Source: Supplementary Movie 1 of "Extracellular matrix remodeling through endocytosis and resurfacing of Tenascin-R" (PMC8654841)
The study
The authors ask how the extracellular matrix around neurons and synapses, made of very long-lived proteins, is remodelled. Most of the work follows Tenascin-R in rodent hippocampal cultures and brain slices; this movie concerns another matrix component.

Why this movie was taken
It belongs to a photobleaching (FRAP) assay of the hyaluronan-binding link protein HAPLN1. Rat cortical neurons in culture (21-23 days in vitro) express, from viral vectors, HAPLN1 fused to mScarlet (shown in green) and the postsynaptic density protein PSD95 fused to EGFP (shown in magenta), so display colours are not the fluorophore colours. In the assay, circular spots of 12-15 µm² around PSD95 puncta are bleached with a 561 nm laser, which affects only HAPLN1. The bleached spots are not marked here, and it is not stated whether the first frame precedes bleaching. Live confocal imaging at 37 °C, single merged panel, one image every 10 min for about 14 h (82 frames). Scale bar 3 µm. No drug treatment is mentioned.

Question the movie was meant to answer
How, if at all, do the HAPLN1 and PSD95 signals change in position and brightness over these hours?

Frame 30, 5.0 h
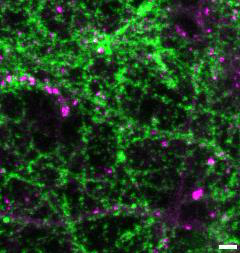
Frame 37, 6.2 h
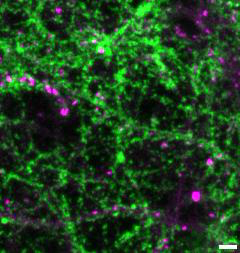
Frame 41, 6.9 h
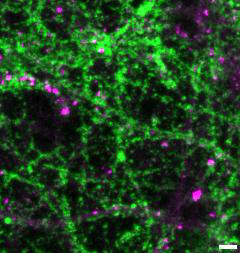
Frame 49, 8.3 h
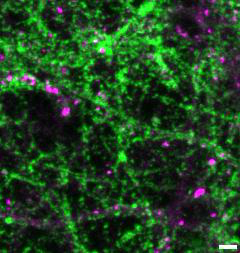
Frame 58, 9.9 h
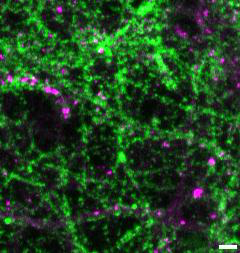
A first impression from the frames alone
One small PSD95 scaffold leaves its site after hours of rest, relocates up to about 3 µm in bouts, then settles at the foot of a dendrite-like process. Seen: the punctum holds its place until about 4.5 h, moves in steps with reversals between about 4.7 and 7.2 h, lies up to about 3 µm away, drifts partly back and then stays nearly still beside the lower end of the dendrite-like PSD95 line. Neighbouring puncta barely move. Known: in other cultures most PSD95 puncta in mature neurons wander less than this, though spines and filopodia can sway and small PSD95 packets can travel. Inference: a net move with a new resting place suggests a relocating scaffold, a shaft-travelling packet or a long spine bending, in a culture with a dense matrix expected to restrain such moves. Replacement of one punctum by another in focus remains possible, though intermediate positions make it less likely.

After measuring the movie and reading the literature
A resting PSD95 spot shifts along its dendrite
In one movie, one of 70 tracked spots of a synapse scaffold protein stayed put for over four hours, shifted about 2.4 µm along what looks like a faint dendrite in back-and-forth steps, and then stayed near its new site for most of the remaining six hours.

What cannot be tested comes first: this movie has no membrane fill, depth series or presynaptic marker, and there is no second movie. Whether the moving spot is a synapse, a spine head or a scaffold packet, and what held or released it, is therefore untested.

What is seen is one event, in 1 of 70 reliably tracked puncta. A small PSD95 spot rests for about 4.5 h, shifts, and then rests again. The field is well registered, with drift below about 0.12 µm and no repeated frames. The spot was found in every frame. Its rest sites lie 2.4 µm apart, and it reached 3.1 µm from its start before drifting partly back. The move is continuous in a kymograph, reverses at frames 31 and 36-39, and covers about 7.6 µm of path. Intensity stays within about 10% between phases, the old site empties as the spot leaves, and no second spot above 30% of its brightness is present. Replacement by another punctum is very unlikely. Its net shift, 2.31 µm, compares with a median of 0.18 µm, and the local branch did not move. One other punctum of the 70 shifts more than 1 µm with conserved intensity.

The "thin rim" is most likely a dendrite. A faint PSD95 band lies ahead of the spot before it moves and remains after it has gone, and bright HAPLN1 spots later travel along it. All positions lie within 0.6 µm of this band, which favours a shift along a shaft. Against this, the rest sites lie to one side of the band and the moving spot to the other, by 0.2-0.4 µm, about the size of the error or slightly more. A swinging spine is therefore not excluded. The final rest is also not perfect: at frames 80-82 the spot shifts another 0.5 µm, as a bright HAPLN1 spot touches it.

The suggested matrix restraint is not supported. HAPLN1 along the route is about half the field median and lower than at 77 of 78 puncta sites, although bleached areas are unmarked.

The authors mention organelle-like movement in both channels, but Supplementary Fig. 20 tracks no PSD95 punctum. The behaviour class is known: in cortical cultures PSD-95:GFP puncta are relatively stable over hours, yet some move laterally, merge and split. What is left as new is one measured track. It is a clean example of known scaffold mobility, not a rule.

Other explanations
1. Long spine or filopodium head swinging over a fixed base (about 0.25). For: reversals; rest sites off the band by 0.2-0.4 µm and opposite-side position during the move; the sideways shift in frames 80-82. Against: the path follows the band for 2.4-3 µm, and no neck is seen. Not excluded without z or a fill.
2. Non-synaptic PSD95 packet or PSD95-bearing organelle in the shaft (about 0.15). For: the authors describe organelle-like movement in both channels; bright HAPLN1 spots travel on the same band. Against: over 4 h of rest before and about 5 h after. Lipofuscin-like autofluorescence is unlikely: the green excess at the spot is mostly 0-1000 against about 2600 in magenta, and the high values at frames 79-80 come from a separate passing green spot.
3. Replacement of one punctum by another in focus (under 0.03). Against: intermediate positions, conserved intensity, no doublet.
4. Drift or local tissue shift (under 0.02). Against: neighbours and branch region stay put.

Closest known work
Nearest: PMC2693930 (opened, passages). PSD-95:GFP in cultured cortical neurons over days: puncta are relatively stable over several hours, but some show considerable lateral movement, merging and splitting, as earlier papers described. Same protein, preparation type, time scale and behaviour class. Left as new: only one measured rest-move-rest track with its distance, reversals and stop near a branch, which the passages read do not show. Its videos could not be opened.
PMC3409177 (opened, passages): PSD-95:EGFP every 10 min for at least 12 h in cultured mouse cortical neurons (13-25 days); split or merged puncta rejected; nothing on relocation in the passages read.
PMC2694798 (opened, passages): cites work that a small proportion of PSD-95 clusters are mobile and most stationary, in young neurons; its own mobile neuroligin/NMDA receptor clusters move µm per minute, far faster.
PMC13225912 (opened, passages): mobility of inhibitory boutons and gephyrin in younger cultures; different synapse type. It cites Dobie and Craig 2011 (PMC6622636), which could not be opened.
PMC6873588 (abstract only): KIF5 transports PSD-95 in dendrites.

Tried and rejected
A first track list (208 seeds) gave dim puncta net shifts up to 2.9 µm; these could be tracker hops, so 70 brighter, back-checked puncta replaced it. Of the four with net shift above 1 µm, two fail intensity conservation. An earlier ridge estimate jumped near the branch (y 212-214) and was replaced by a fitted line from epochs when the spot was elsewhere. First script failed on the scale-bar mask.
Dense matrix overcome: not supported. Displayed HAPLN1 along the route before and at the move is 29.5 against a field median of 60.6, lower than at 77 of 78 puncta sites. Low HAPLN1 permitting the move is one event and untested; bleached spots are unmarked.
A HAPLN1 change preceding the move: nothing clear. HAPLN1-bright spot displacing the punctum: one touches it at frames 79-80, just as it shifts about 0.5 µm; a single coincidence, and no bright HAPLN1 spot was noticed at the main move. Frame 36 as splitting: one frame, not interpretable.

